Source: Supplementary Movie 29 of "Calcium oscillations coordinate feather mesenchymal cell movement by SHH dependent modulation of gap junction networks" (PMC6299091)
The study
The authors culture pieces of dorsal skin from chicken embryos, in which feather buds keep elongating, and ask how calcium channels, gap junctions and signalling pathways relate to the movement of mesenchymal cells inside the bud.

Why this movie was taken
It is the drug-treated member of a cell-tracking set that also includes an untreated control. A stage H&H 34 skin explant was treated with nifedipine, a blocker of voltage-gated calcium channels (dose not given for this movie). Nuclei carry histone H2B-GFP (green), which marks cell position, not calcium. Three 3D views of one bud run together: top left, original recording; top right, mesenchyme only, with epithelium segmented out; bottom left, mesenchymal cell trajectories, with green dots for tracked nuclei and line colour coding time. Z-stacks were taken every 3 min; the printed clock runs from 0 to about 9 h 16 min. Scale bars 50 µm. The anterior and posterior ends are not labelled in the frames.

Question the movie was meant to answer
How do mesenchymal cells in the bud move, in direction and extent, when voltage-gated calcium channels are blocked?

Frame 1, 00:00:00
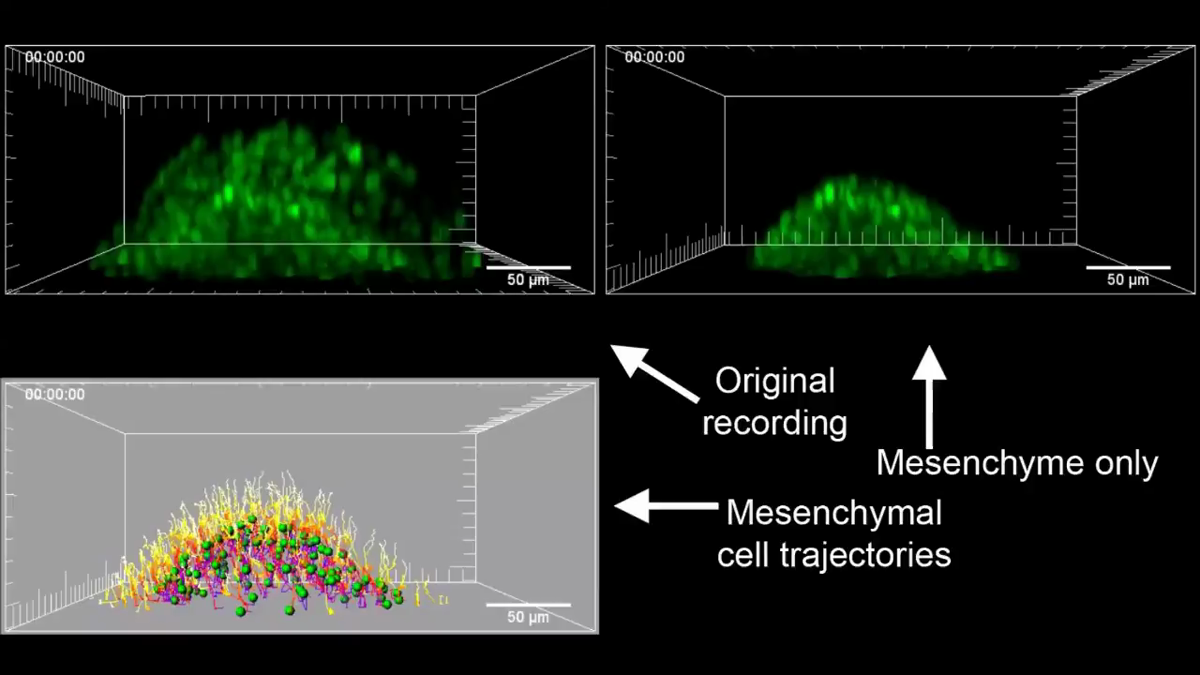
The system is a young feather bud, a dome of dermal mesenchyme capped by epithelium. The two layers signal to each other, and the bud normally turns from a near-symmetric mound into a filament that lengthens and leans posteriorly. Other work on buds implicates epithelial Shh, posterior Wnt/β-catenin activity, and mesenchymal calcium activity coupled through gap junctions in this elongation. Nifedipine blocks L-type voltage-gated channels, so the experiment asks whether mesenchymal cells still move, and still share a direction, when that calcium entry is reduced. H2B-GFP reports where nuclei are; calcium itself is not seen.

At time zero the bud is a low, broad mound with no pronounced lean. Closely packed nuclei fill it, and the segmented mesenchyme forms a smaller dome, roughly 55 µm high and 150 µm wide, so the epithelium makes up much of the outer contour. The tracks appear to be drawn in full already, since paths extend from nuclei at their starting positions. They therefore preview later movement: many run toward the bud surface, spreading somewhat at the flanks, over perhaps a few tens of micrometres. Whether this is active migration or passive carriage by tissue growth or drift cannot yet be told.

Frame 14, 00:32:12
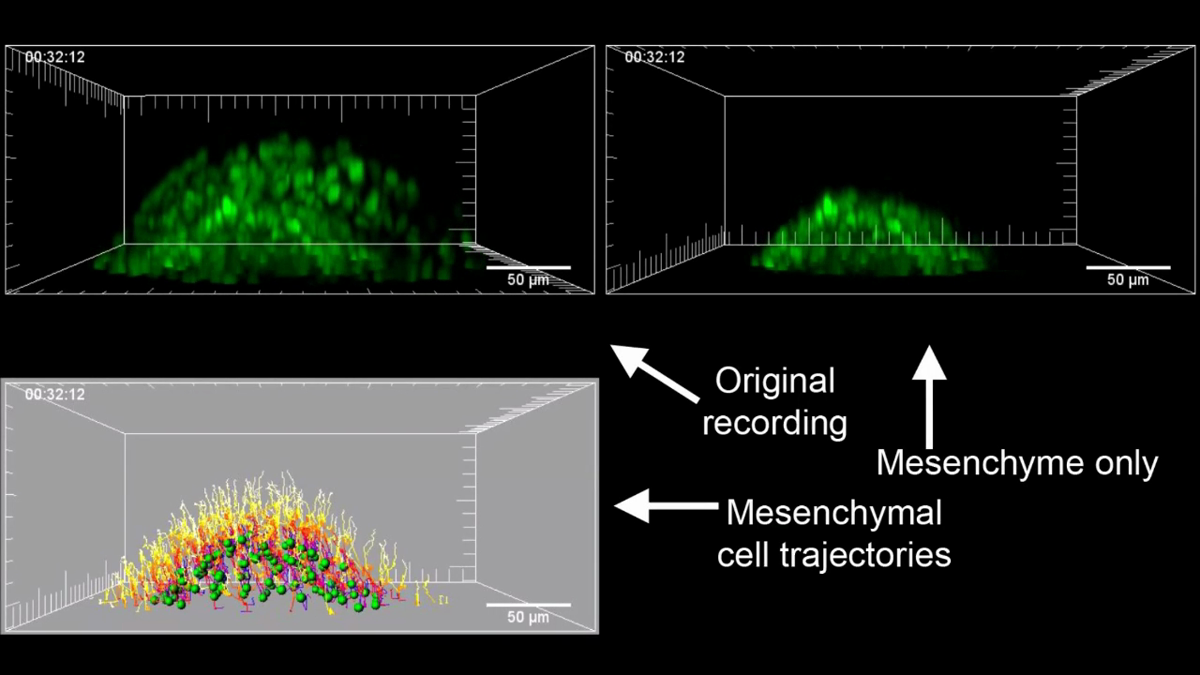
In the first half hour the whole bud sinks by roughly 7–10 µm, so there is no sign yet of outgrowth. The bud tip, the top of the segmented mesenchyme and the uppermost tracked nuclei all drop by similar amounts, while bright nuclei inside the bud keep their neighbours and move down together. Such shared displacement of epithelium and mesenchyme argues against mesenchymal cells migrating on their own. More likely the explant is settling or drifting in focus, or relaxing after mounting; an early contraction response to nifedipine is possible but untested here. The mesenchyme also looks shorter and narrower at one flank, but its base lies at the floor of the imaged volume, so some tissue has probably passed out of view rather than shrunk.

No shared sideways movement or lean appears. My earlier reading of the tracks needs amending: the nuclei first go down, so the outward stretches must mostly come later.

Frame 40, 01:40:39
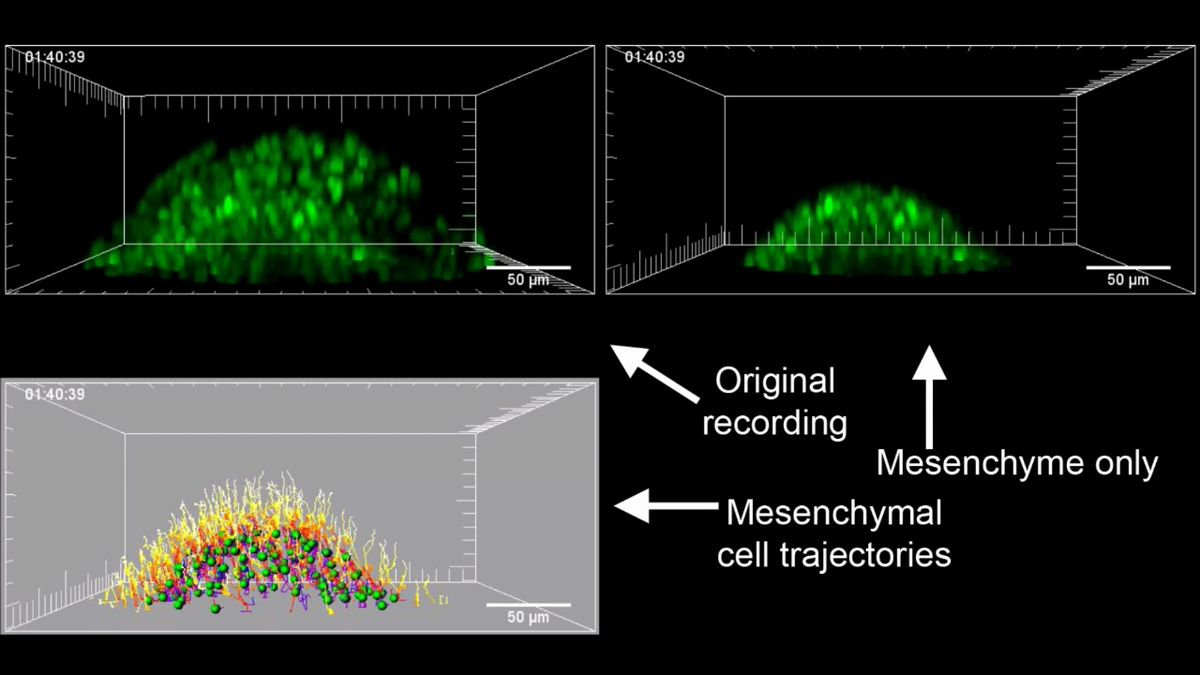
The bud has stopped sinking and begun to rise slowly, with the mesenchyme and its epithelial cover still moving as one piece. For roughly the first 45 minutes the bud holds nearly level. In the last 25 minutes or so the bud tip, the top of the segmented mesenchyme and the uppermost tracked nuclei all lift, ending only about 3–5 µm above where they began. The brightest interior nucleus keeps its place among its neighbours and ends almost level with its start, so any gain is small and perhaps greater toward the tip.

This could be early growth, or the explant recovering from its earlier sinking; so small a shared lift cannot separate the two. The mesenchyme broadens at its base as the bud rises, which fits deeper tissue re-entering the imaged volume better than cells migrating outward.

No common sideways drift or posterior-type lean has emerged. That is compatible with weak directional coordination under nifedipine, but it is too early to attribute this to the block.

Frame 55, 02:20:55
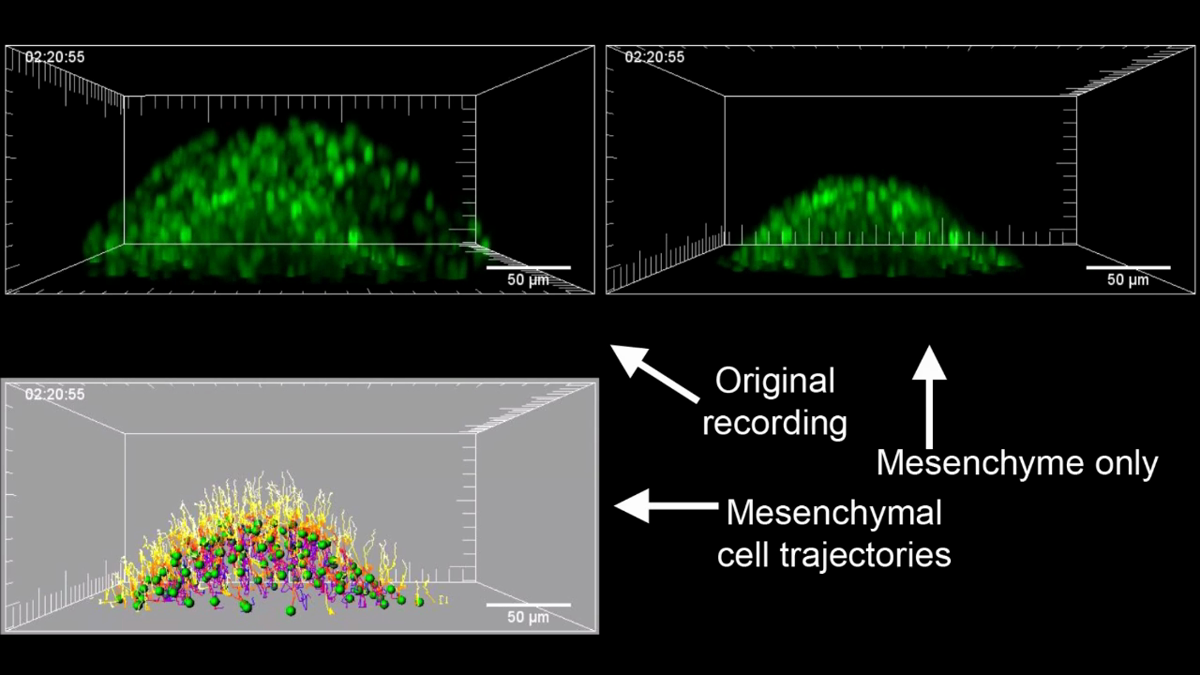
The bud keeps rising, and its deep and superficial cells now lift by about the same amount, so the tissue is still moving largely as a block. Over these 40 minutes the tip, the top of the mesenchyme and a bright interior nucleus each climb roughly 4–6 µm, as does a bright nucleus near the base. That weakens my earlier suggestion that the gain is greater toward the tip, as tip-led elongation would predict.

Added to the previous lift, this roughly cancels the initial sinking, so recovery or drift of the explant explains it as well as growth does; tissue expanding below the imaged volume could also push the bud up. The mesenchyme's visible base widens and tracked nuclei appear farther out along both flanks, probably because deeper tissue is entering view.

Interior nuclei largely keep their neighbours, and no shared sideways course emerges. Cells are therefore displaced without evident directed migration, though only the untreated control could tie this to nifedipine.

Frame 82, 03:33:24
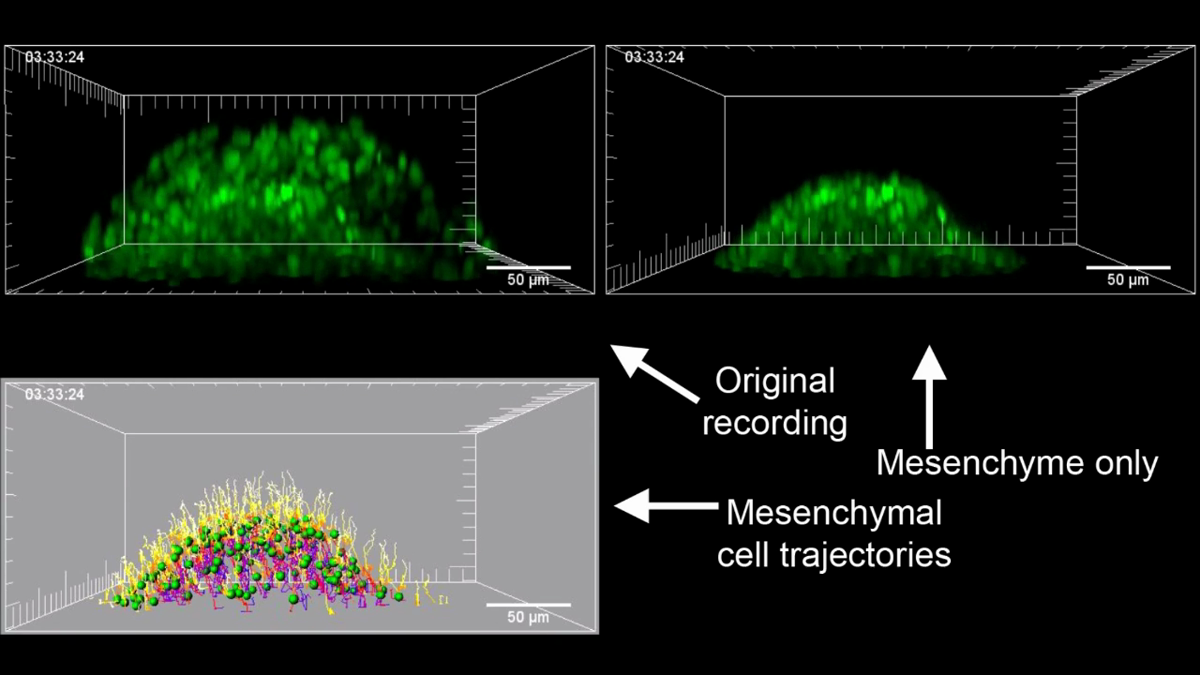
The bud's rise slows to a halt, and surface and core slow together. The epithelial tip, the top of the mesenchyme and most tracked nuclei climb about 3–4 µm until roughly 03:15, then all slip back by about 1 µm, leaving a net gain near 2 µm. Such a shared rise and reversal fits whole-explant lift and drift better than core cells pushing into a stationary cover.

One mesenchymal cell low on a flank behaves differently, and it has probably divided. Its nucleus is single, compact and very bright until about 02:40, lengthens along the slope of the bud, and from about 03:05 to 03:13 resolves into two. The brighter upper nucleus ends about 14 µm above the starting position and slightly toward the midline, while the dimmer lower one stays near that level, leaving them about 13 µm apart. Both also appear in the mesenchyme view. Spindle elongation and daughter separation would explain the upward excursion without directed migration, although a second nucleus uncovered from behind the first cannot be excluded.

Mesenchymal cells therefore probably still divide under nifedipine, while the bud develops no clear lean and its cells no shared sideways course.

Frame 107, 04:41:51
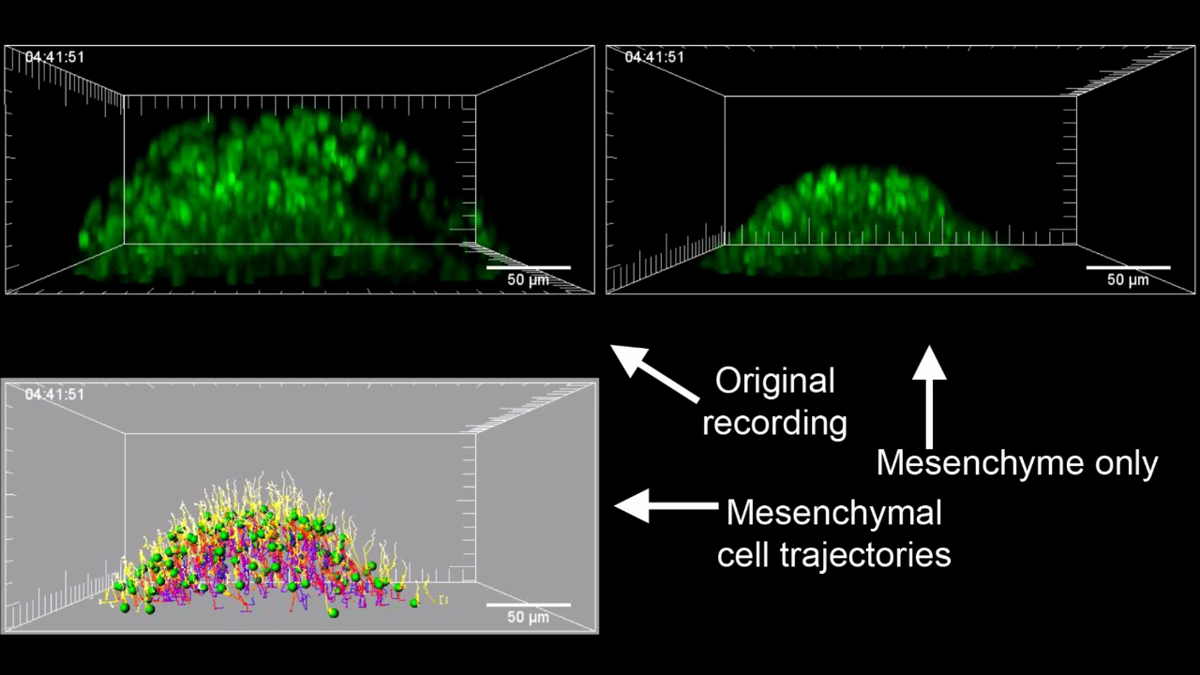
The bud's rise resumes, with epithelium and mesenchyme lifting together. For roughly the first 20 minutes the tip is nearly level, then it climbs about 5–6 µm, while the mesenchymal top gains about 4 µm over the whole interval and most tracked nuclei about 6 µm. Epithelial growth, pressure from the core or whole-explant lift could all contribute.

The two nuclei of the probable mesenchymal division low on the flank stay close together and dim gradually, rising little relative to the tissue around them, so the earlier excursion did not become a migratory stream. The mesenchymal base spreads by about 10 µm in total, with tracked nuclei appearing low on both flanks; this again fits deeper tissue entering view.

High on the same flank, in tissue absent from the mesenchyme view, two neighbouring nuclei brighten and become compact between about 04:14 and 04:18. They were already separate beforehand, so they are not a newly divided pair. At about 04:30 one of them becomes two small bodies side by side. This is probably an epithelial division, though a dying nucleus breaking up would look similar.

Mesenchymal cells still gain height mainly with the surrounding tissue, without a shared sideways course or clear bud lean.

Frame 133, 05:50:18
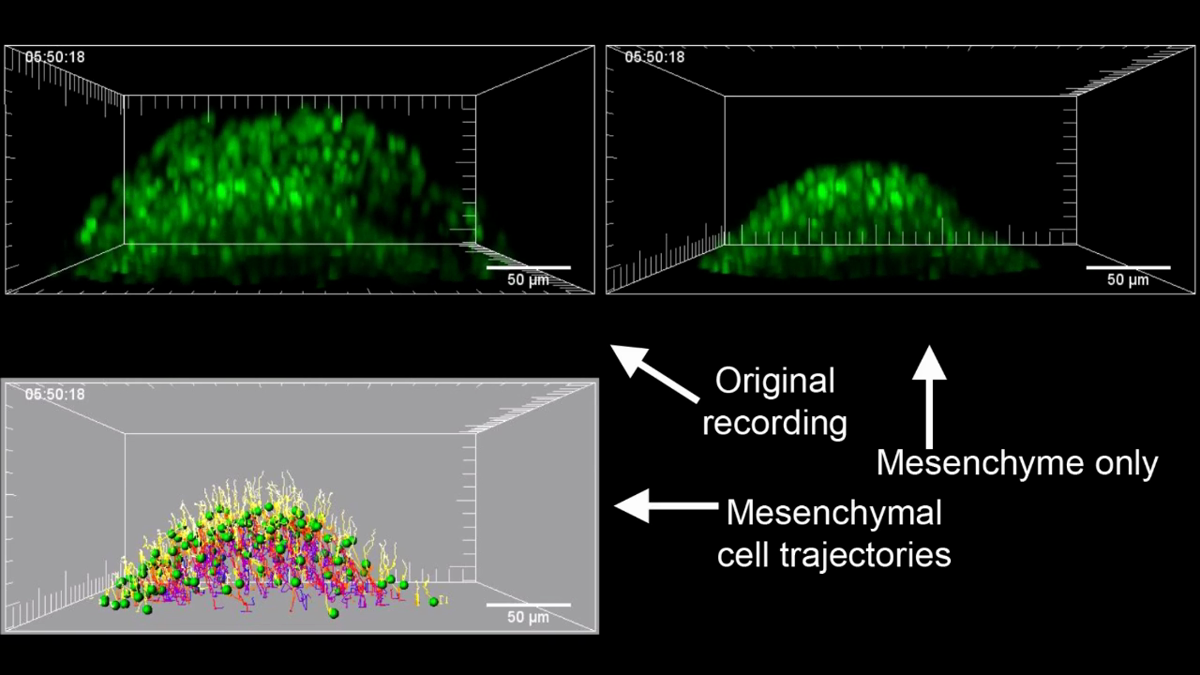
The bud's rise has slowed again, to a small gain shared by epithelium and mesenchyme. Over these 70 minutes the tip climbs only about 1 µm and the mesenchymal top about 2 µm, while bright interior nuclei stay nearly level and keep their neighbours. Differences this small cannot separate growth from explant drift, but they show no core cells streaming toward the tip. The mesenchymal base widens by only a few micrometres, and tracked nuclei appear farther out on both flanks, again more likely entering the volume than migrating there.

Epithelial cells meanwhile remain active under nifedipine. Near the base, one nucleus is compact and bright from about 04:54, and by about 05:18 two bright spots lie side by side in its place, 6–8 µm apart before they dim: a probable division, with no counterpart in the mesenchyme view. High on one flank, the cluster that brightened earlier keeps changing, with several nuclei becoming compact and bright in turn, and by about 05:40 a group of small, rounded nuclei sits there. Repeated local division would produce this; nuclear fragmentation in dying cells is the main alternative.

Bud and mesenchyme remain broad, with no new lean or shared sideways course. The block therefore has not stopped every cell activity, but whether it weakens directed movement still needs the control.

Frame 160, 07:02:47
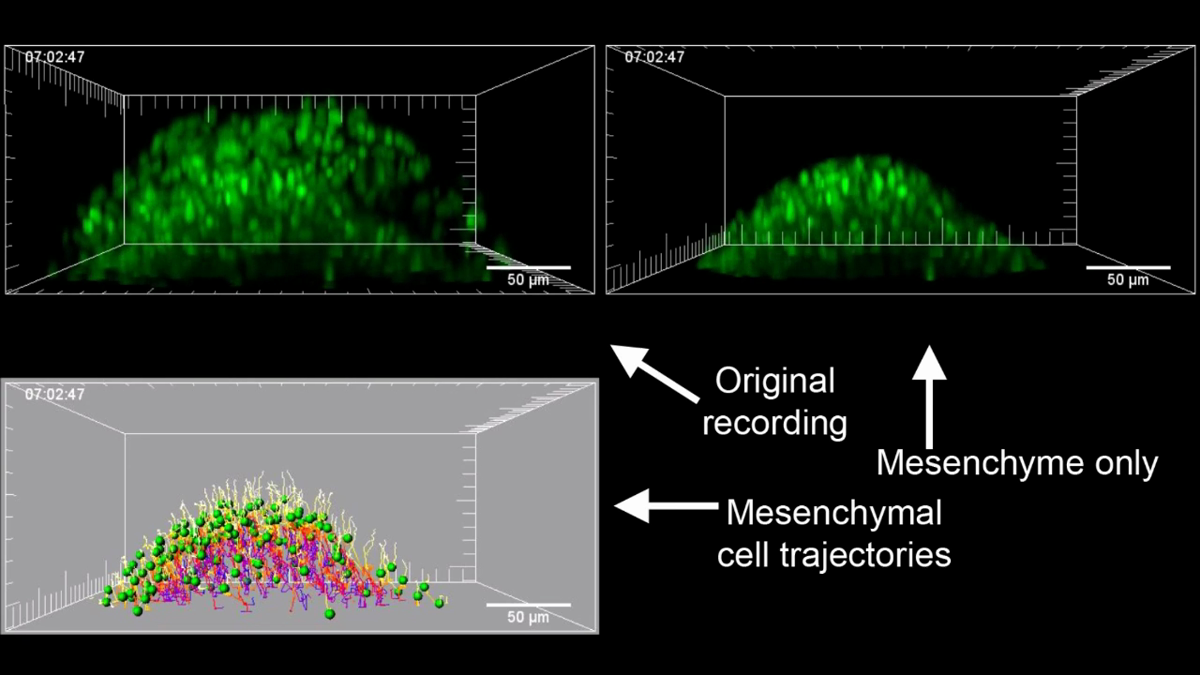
The bud gains only a little height, and for most of the interval its tip does not move. The epithelial tip stays level until about 06:40, then lifts about 2–3 µm in the last 20–25 minutes. The mesenchymal top climbs 3–4 µm over the whole interval, and core nuclei and most tracked cells about 2–3 µm. The mesenchyme thus gains slightly under a stalled cover before both lift together, but by so little that it cannot be read as cells pushing toward the tip.

The movement is uneven low on the flanks. Some of the outermost tracked mesenchymal nuclei stay almost level, and others rise 6 µm or more. Pure drift should have lifted them all alike, so the mesenchyme may be deforming slightly, although nuclei at the volume floor are hard to follow.

Core nuclei mostly keep their neighbours, and the mesenchymal base widens by only a few micrometres. Cells therefore still gain height under nifedipine without visible streaming, shared sideways movement or bud lean; whether the block limits that movement remains for the control to show.

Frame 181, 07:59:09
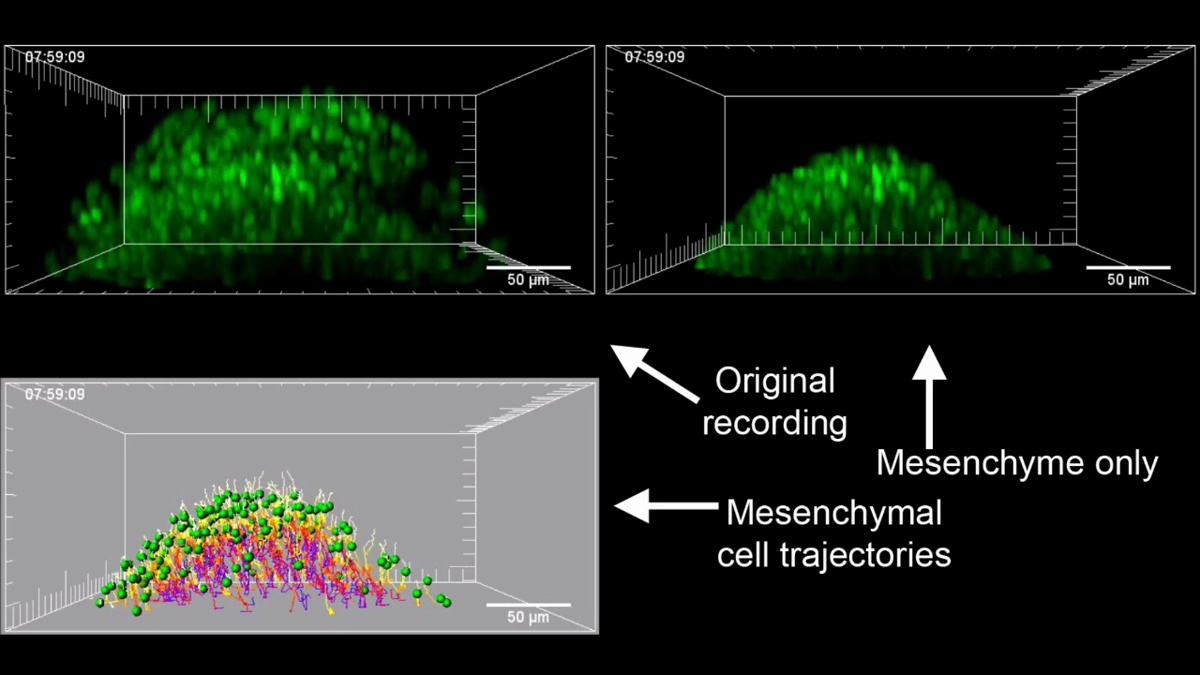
The bud is jolted downward and then rises quickly. Until about 07:31 tip, mesenchyme and core climb together by about 2–4 µm. Between 07:31 and 07:35, a single time step, the epithelium, the mesenchymal top and nearly all tracked nuclei drop together by 2–3 µm. So sudden and uniform a fall is not cell migration: the explant or the focus must have shifted, or the tissue briefly contracted as a whole. Over the next 25 minutes the same layers recover and climb about 5–6 µm, ending about 5–6 µm above the start of the interval. Core nuclei keep their neighbours throughout, so passive carriage explains both directions best.

Low on the flanks the response is uneven. The outermost tracked nucleus on one flank stays level and shifts outward by about 4 µm, while nuclei on the other flank mostly rise 3–7 µm with little outward movement. This is some local deformation on one side, with no common posterior-type course.

The low nucleus I cited as lagging drops out of the tracks. Under nifedipine, cells still move, but modestly and without visible streaming or bud lean.

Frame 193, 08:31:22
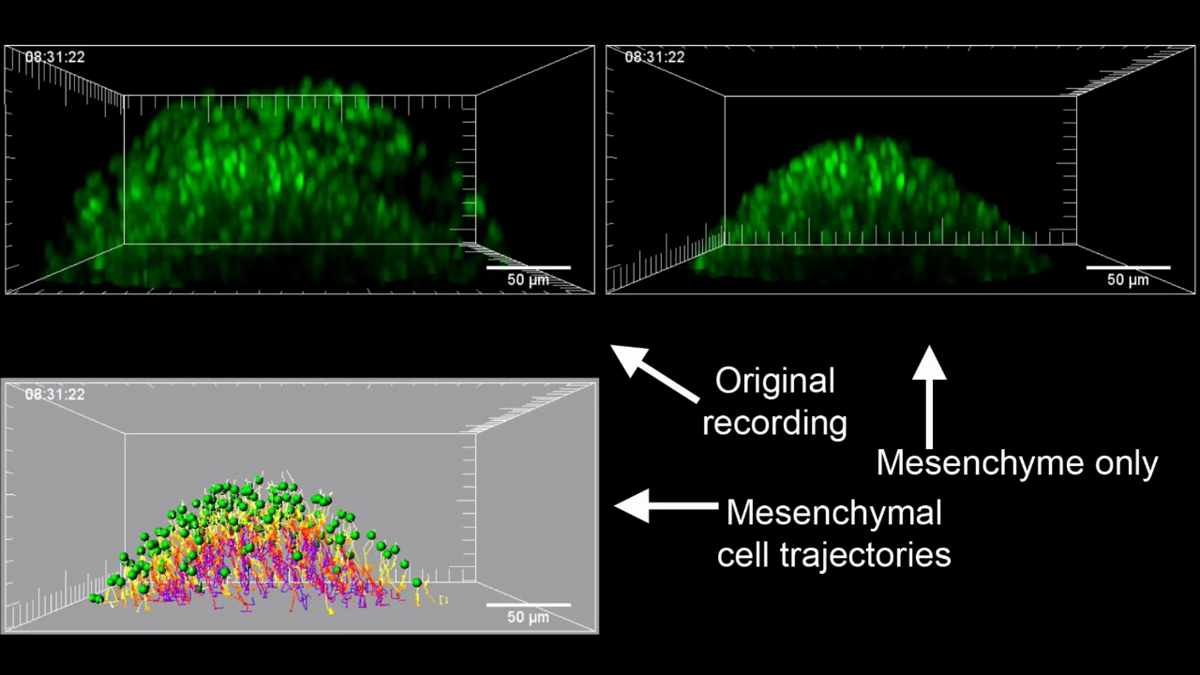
The bud is still being lifted as a unit, at close to 10 µm per hour. The mesenchymal top, the bright interior nuclei and the epithelial tip each gain roughly 5–6 µm over the 32 minutes, and tracked nuclei across the core and both flanks mostly gain 3–6 µm. Core nuclei keep their neighbours throughout. Because flank and core rise by similar amounts, tissue expanding underneath or explant drift explains this better than tip-directed migration.

The outermost tracked nuclei on one flank drop out of tracking, and others a little higher rise instead of spreading. The base of the mesenchyme also dims, probably because it is imaged through more tissue, so lost tracks need not mean lost cells.

One flank nucleus, also present in the mesenchyme view, brightens between about 08:07 and 08:19 and then fades. Mitotic chromatin condensation could cause this, but no daughter pair is clearly resolved. Under nifedipine the bud still shows no shared sideways course or new lean.

